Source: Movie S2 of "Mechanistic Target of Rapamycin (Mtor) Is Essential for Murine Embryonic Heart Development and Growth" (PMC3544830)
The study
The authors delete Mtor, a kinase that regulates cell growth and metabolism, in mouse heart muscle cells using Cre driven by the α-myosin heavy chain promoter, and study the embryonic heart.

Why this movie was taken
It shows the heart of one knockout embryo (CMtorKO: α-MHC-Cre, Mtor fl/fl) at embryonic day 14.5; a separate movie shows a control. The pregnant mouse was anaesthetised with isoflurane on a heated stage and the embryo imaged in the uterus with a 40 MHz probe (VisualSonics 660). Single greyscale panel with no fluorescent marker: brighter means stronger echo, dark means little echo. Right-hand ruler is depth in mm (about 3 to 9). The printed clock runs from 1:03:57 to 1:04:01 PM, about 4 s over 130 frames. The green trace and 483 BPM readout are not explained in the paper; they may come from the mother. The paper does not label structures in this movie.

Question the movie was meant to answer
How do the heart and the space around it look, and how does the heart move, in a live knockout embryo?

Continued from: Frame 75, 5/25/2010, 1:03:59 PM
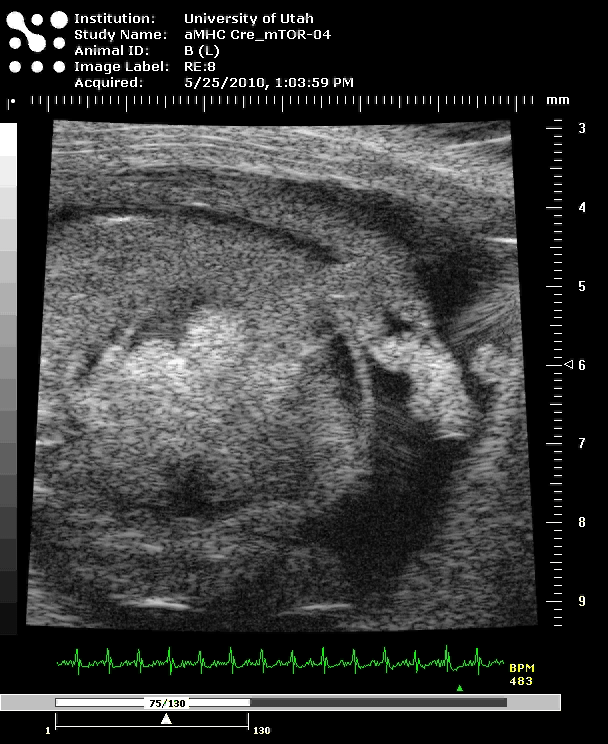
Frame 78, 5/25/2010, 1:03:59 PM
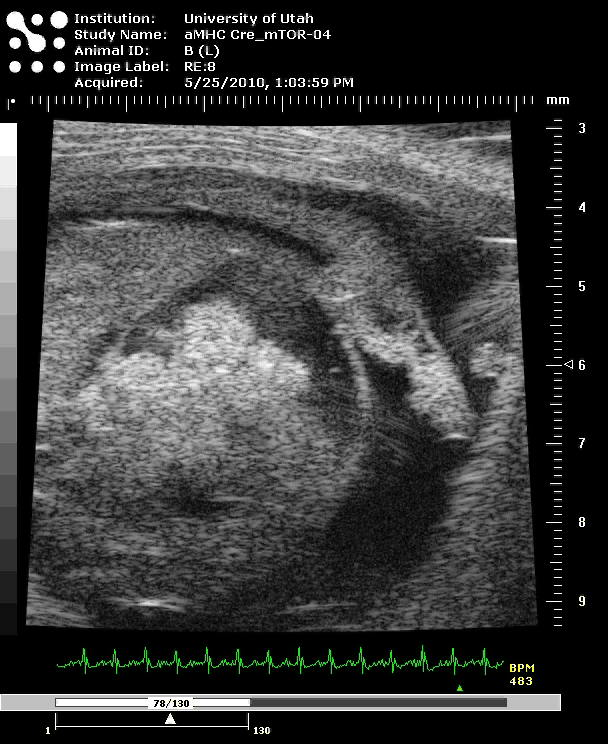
The mother's probable breath peaks and recoils, carrying the imaging plane back through the Mtor-deleted heart. The embryo is displaced slightly further at first: the lobe near the thin body wall blends almost completely into moderately echogenic tissue. The lobe then begins to re-emerge, and mostly in the last 0.03 s its edge sharpens and the three-bulge view returns. The chest wall and maternal layers move too, and the echo-poor pocket outside the chest largely fills in, so ventricular filling cannot be the main cause. The same return occurred about 2 s earlier, suggesting roughly 30 breaths per minute, plausible under isoflurane.

The probable pericardial effusion again spans about 0.5 to 0.6 mm beside the lobe tip, holds a small echo, and continues over the middle bulge. A fluid space at the opposite shoulder stays visible throughout, so even the most displaced slice contains fluid. With inward movements about 0.5 s apart, the ventricle is probably refilling, but plane motion hides it.

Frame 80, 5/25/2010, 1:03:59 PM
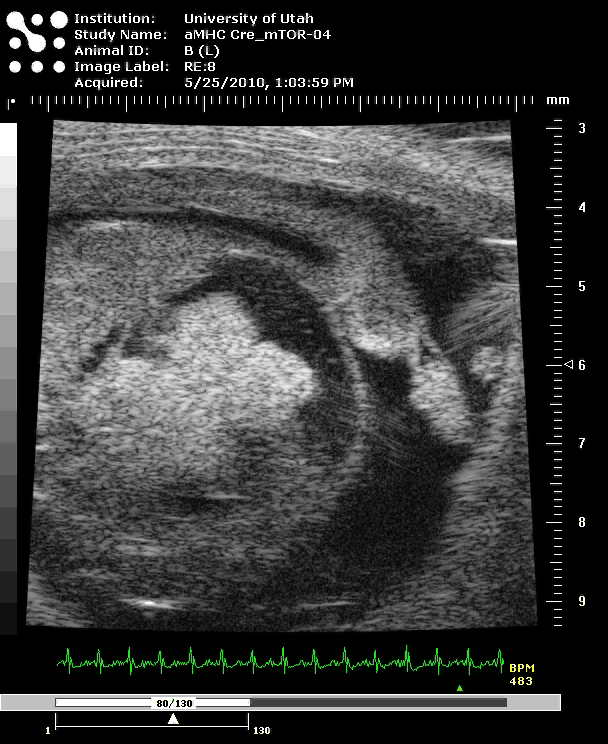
The mother's recoil, probably the end of her breath, finishes bringing the imaging plane back through the Mtor-deleted heart. Over about 0.06 s, the lobe near the thin body wall recovers its blunt tip and sharp deep edge, mostly in the first 0.03 s, as the echo-poor pocket outside the chest disappears. The same order of recovery followed the earlier breath, so the blurred lobe was again cut obliquely rather than structurally changed.

The probable pericardial effusion clears from hazy to sharply echo-poor: about 0.4 mm over the middle bulge, 0.3 to 0.4 mm beside the lobe tip and roughly 0.6 to 0.8 mm across the groove between them. Several small echoes float in it, perhaps cells or protein. At the opposite shoulder, a recess sharpens and the pocket beside the middle bulge closes in the last 0.03 s. This is what atrial emptying did in earlier beats, and it falls when the roughly 0.5 s rhythm would place it, but the returning section could look the same.

The tip ends slightly farther out, as ventricular filling would produce, but the chest wall shifts too, so filling remains unproven.

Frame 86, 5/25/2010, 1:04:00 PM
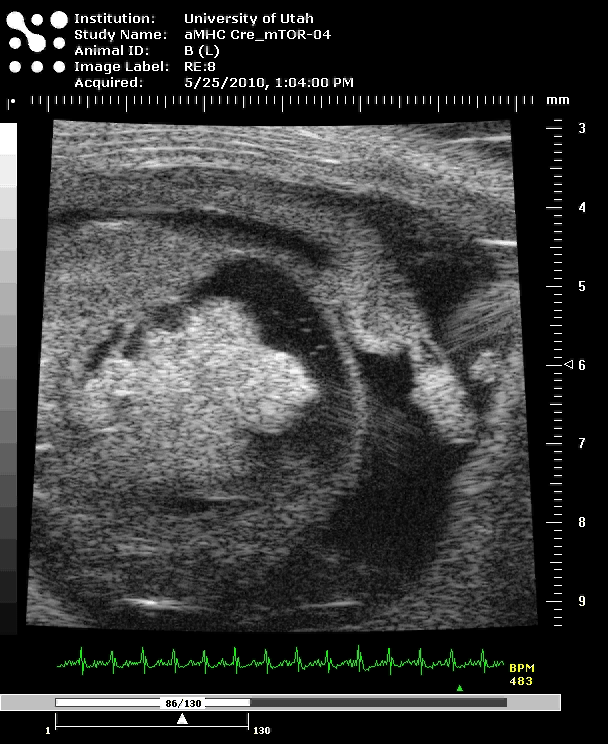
The Mtor-deleted heart tops off its filling and begins another ventricular contraction. The lobe near the thin body wall pushes its tip outward by only about 0.04 mm over roughly 0.1 s, and the fluid beside it narrows to about 0.3 mm. The lobe's deep edge and the middle bulge reach their fullest early in that time. They then start inward for about 0.1 s while the tip is still out, by 0.05 to 0.1 mm each. The tip follows in the last 0.03 s, drawing in by about 0.05 mm as the recess beneath the lobe sharpens. The contraction therefore seems to show first along the sides of the lobe and in the middle bulge, and last at the tip.

The opposite shoulder stays drawn down for most of this interval, as an atrium that has just emptied would, and begins to swell again in the last 0.06 to 0.1 s as the ventricle contracts. The pocket between it and the middle bulge reopens at the same time.

The probable effusion clears further and its suspended echoes sharpen, most likely as the last of the maternal movement settles.

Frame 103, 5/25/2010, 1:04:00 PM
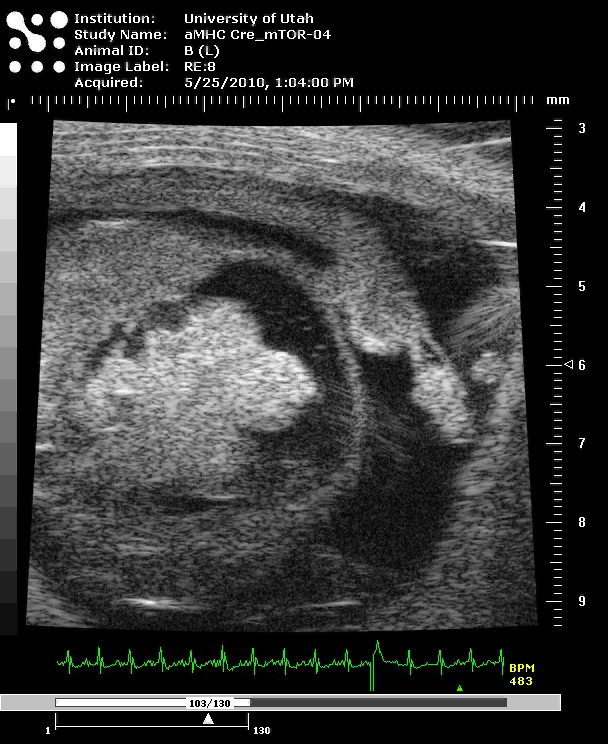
The Mtor-deleted heart completes almost a full beat, and the mother stays still enough for it to be read as cardiac motion. The contraction that had just begun finishes within about 0.13 s: the lobe near the thin body wall draws its tip in by roughly 0.1 mm. The lobe then refills over about 0.22 s, pushing its tip out by about 0.15 mm, and levels off before drawing in again by about 0.05 mm in the last 0.06 to 0.1 s. The fluid beside it narrows from about 0.4 to below 0.3 mm, then begins to widen.

The middle bulge sinks, rises by nearly 0.1 mm and sinks with the lobe. Because the chest wall barely moves, this strengthens its ventricular identity. The shoulder stays full while both fill, empties abruptly over about 0.06 s as they reach their fullest, and swells again as they begin to contract. An atrium contracting at the end of diastole, one beat ahead of each ventricular contraction, would do this.

More than four trace beats pass during a single cycle, so the embryonic rhythm is near 115 per minute, inside a persistent probable effusion.

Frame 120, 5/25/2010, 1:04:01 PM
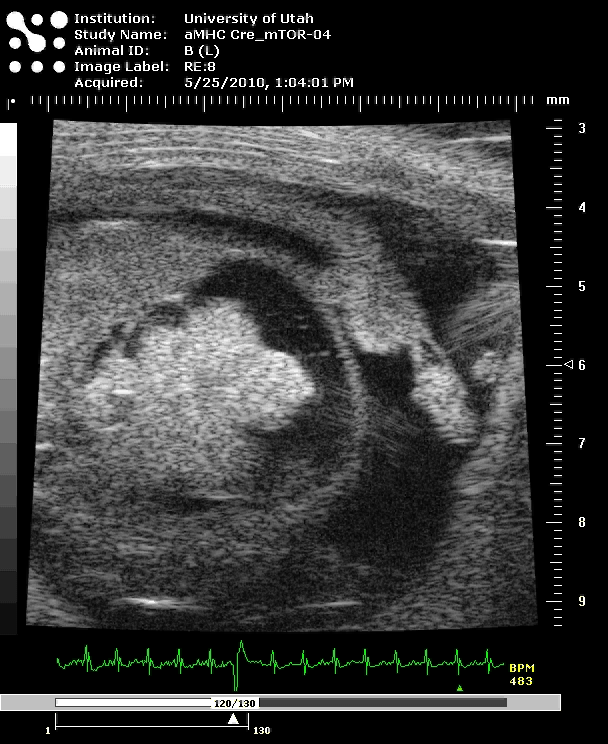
The Mtor-deleted heart finishes a contraction, refills and begins another, with no maternal breath interrupting. The lobe near the thin body wall first draws its tip in by nearly 0.1 mm. It then refills, pushing the tip out by about 0.13 mm within 0.16 s, after which the tip almost plateaus for nearly 0.2 s. The lobe is not yet full at that point: its deep edge keeps descending at a similar pace for about another 0.1 s, covering almost half of its travel, so filling is steady rather than concentrated early. The tip then draws in by about 0.1 mm in the last 0.1 s.

The middle bulge rises and sinks by less than 0.1 mm with the lobe, again as a ventricle would. The shoulder stays full while they fill. It then empties within about 0.06 s, when the lobe has already made nearly all of its expansion, and a thin tongue of probable pericardial fluid spreads over it. It swells again as the ventricle contracts. An atrium contracting last, on a nearly full ventricle, fits this order, though one slice cannot measure volume.

One cycle spans more than four trace beats, or roughly 0.5 s, about 115 per minute.

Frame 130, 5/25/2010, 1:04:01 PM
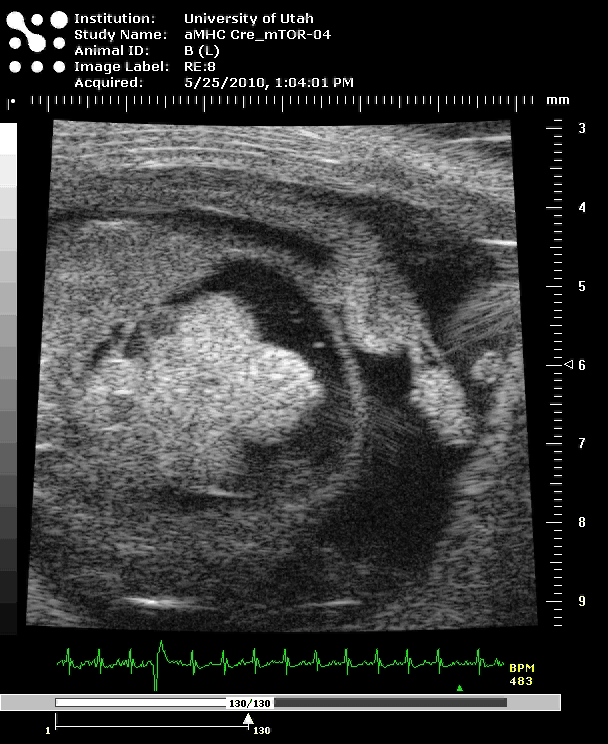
The Mtor-deleted heart ends its contraction and refills, probably in ventricular diastole. The lobe near the thin body wall draws its tip in by about another 0.05 mm over the first 0.06 s, and its deep edge rises by nearly 0.1 mm. The tip then moves outward by about 0.13 mm, mostly over 0.12 to 0.2 s. The deep edge descends by about 0.2 mm, and the fluid beside the tip narrows from about 0.4 to just under 0.3 mm. The middle bulge rises steadily with the lobe by less than 0.1 mm. The opposite shoulder stays full until the last 0.03 to 0.06 s, then drops abruptly as its pocket beside the middle bulge closes. The maternal layers are still, so this is again probably the atrium contracting at the end of ventricular filling.

Across the movie, this heart keeps a regular beat of about 115 per minute, in which atrial emptying comes before each clearly seen ventricular contraction, inside a persistent probable effusion. Loss of Mtor could slow or weaken the muscle, but anaesthesia, cooling or low oxygen could also slow it, and one slice cannot measure its pumping.

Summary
The embryonic heart fills and ejects by cycling its atria and ventricles, while Mtor deletion is confined to its cardiomyocytes. Here the heart is most likely the echogenic, multi-lobed mass, partly surrounded by a persistent echo-poor layer that is probably pericardial effusion. The lobe near the thin body wall draws its tip in and out by about 0.15 mm, and its deep edge by about 0.2 mm, every 0.5 s from 1:03:57 to 1:04:01. The middle bulge moves with it, so both are probably ventricular. The opposite shoulder behaves as an atrium: it stays full during most of ventricular filling, empties abruptly within about 0.06 s at the end (from 1:03:58 in each clear beat), and swells again as the ventricle contracts. The beat is regular, about 115 per minute, with atrium leading ventricle, well below the 483 BPM readout, which is probably maternal. Maternal movements, probably breaths, shift the slice at 1:03:57 and again 2 s later, hiding the heart's own motion. The effusion persists on either side of both.

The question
The movie answers the question partly. It shows a beating knockout heart inside a wide probable effusion, about 0.3 to 0.4 mm at the lobe tip and 0.6 to 0.8 mm in the groove between bulges. Frames 1 and 130 show a filled lobe and frame 56 a drawn-in one, so the Mtor-deleted muscle still contracts and relaxes. Frames 12 and 75 are displaced by maternal movement and should not be used to judge contraction. The control movie (one embryo, another section) also shows an echo-poor pocket of up to about 0.5 mm beside its heart, but only over the near pole, so the knockout differs in the extent of its space more than in maximum width. The control heart's surface moves by about 0.25 mm, mostly at intervals of 0.25 to 0.3 s with intermittent pauses, so the knockout's beat is slower; whether it is weaker cannot be judged across two sections. Wall thickness, ejection and blood flow cannot be read here, and one embryo of each kind cannot attribute the effusion or rate to Mtor loss.

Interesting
1. Small echoes float in the probable effusion (clear in frame 130). They could be shed cells, blood or protein, pointing to leaky vessels or bleeding. I am confident that they are there, but not of what they are. Sampling the fluid for cells and protein, with histology of the epicardium and vessels, would test this.

2. The rhythm is slow, yet an atrial emptying comes just before each clearly seen ventricular contraction. Conduction therefore seems preserved while pacemaking is slow. Mtor loss might slow the pacemaker, but the mothers also differ: this one breathes about every 2 s, the control's about every 0.55 s, and this recording was made an hour later. Deeper anaesthesia could lower oxygen, and hypoxia slows embryonic mouse hearts [PMC3229565]. I am sure of the rate, fairly sure of the order, unsure of the cause. Littermates at matched maternal breathing and temperature, then explanted hearts, would separate these.

3. In the clear beats, the lobe has made about 80% or more of its expansion, at a steady pace, before the shoulder empties. Normal embryonic ventricles usually rely heavily on atrial contraction, so this could reflect a long diastole, weak atria (α-MHC-Cre acts there too) or altered stiffness. My confidence is low, from one slice. Inflow Doppler comparing early and atrial waves at matched rates would test it.

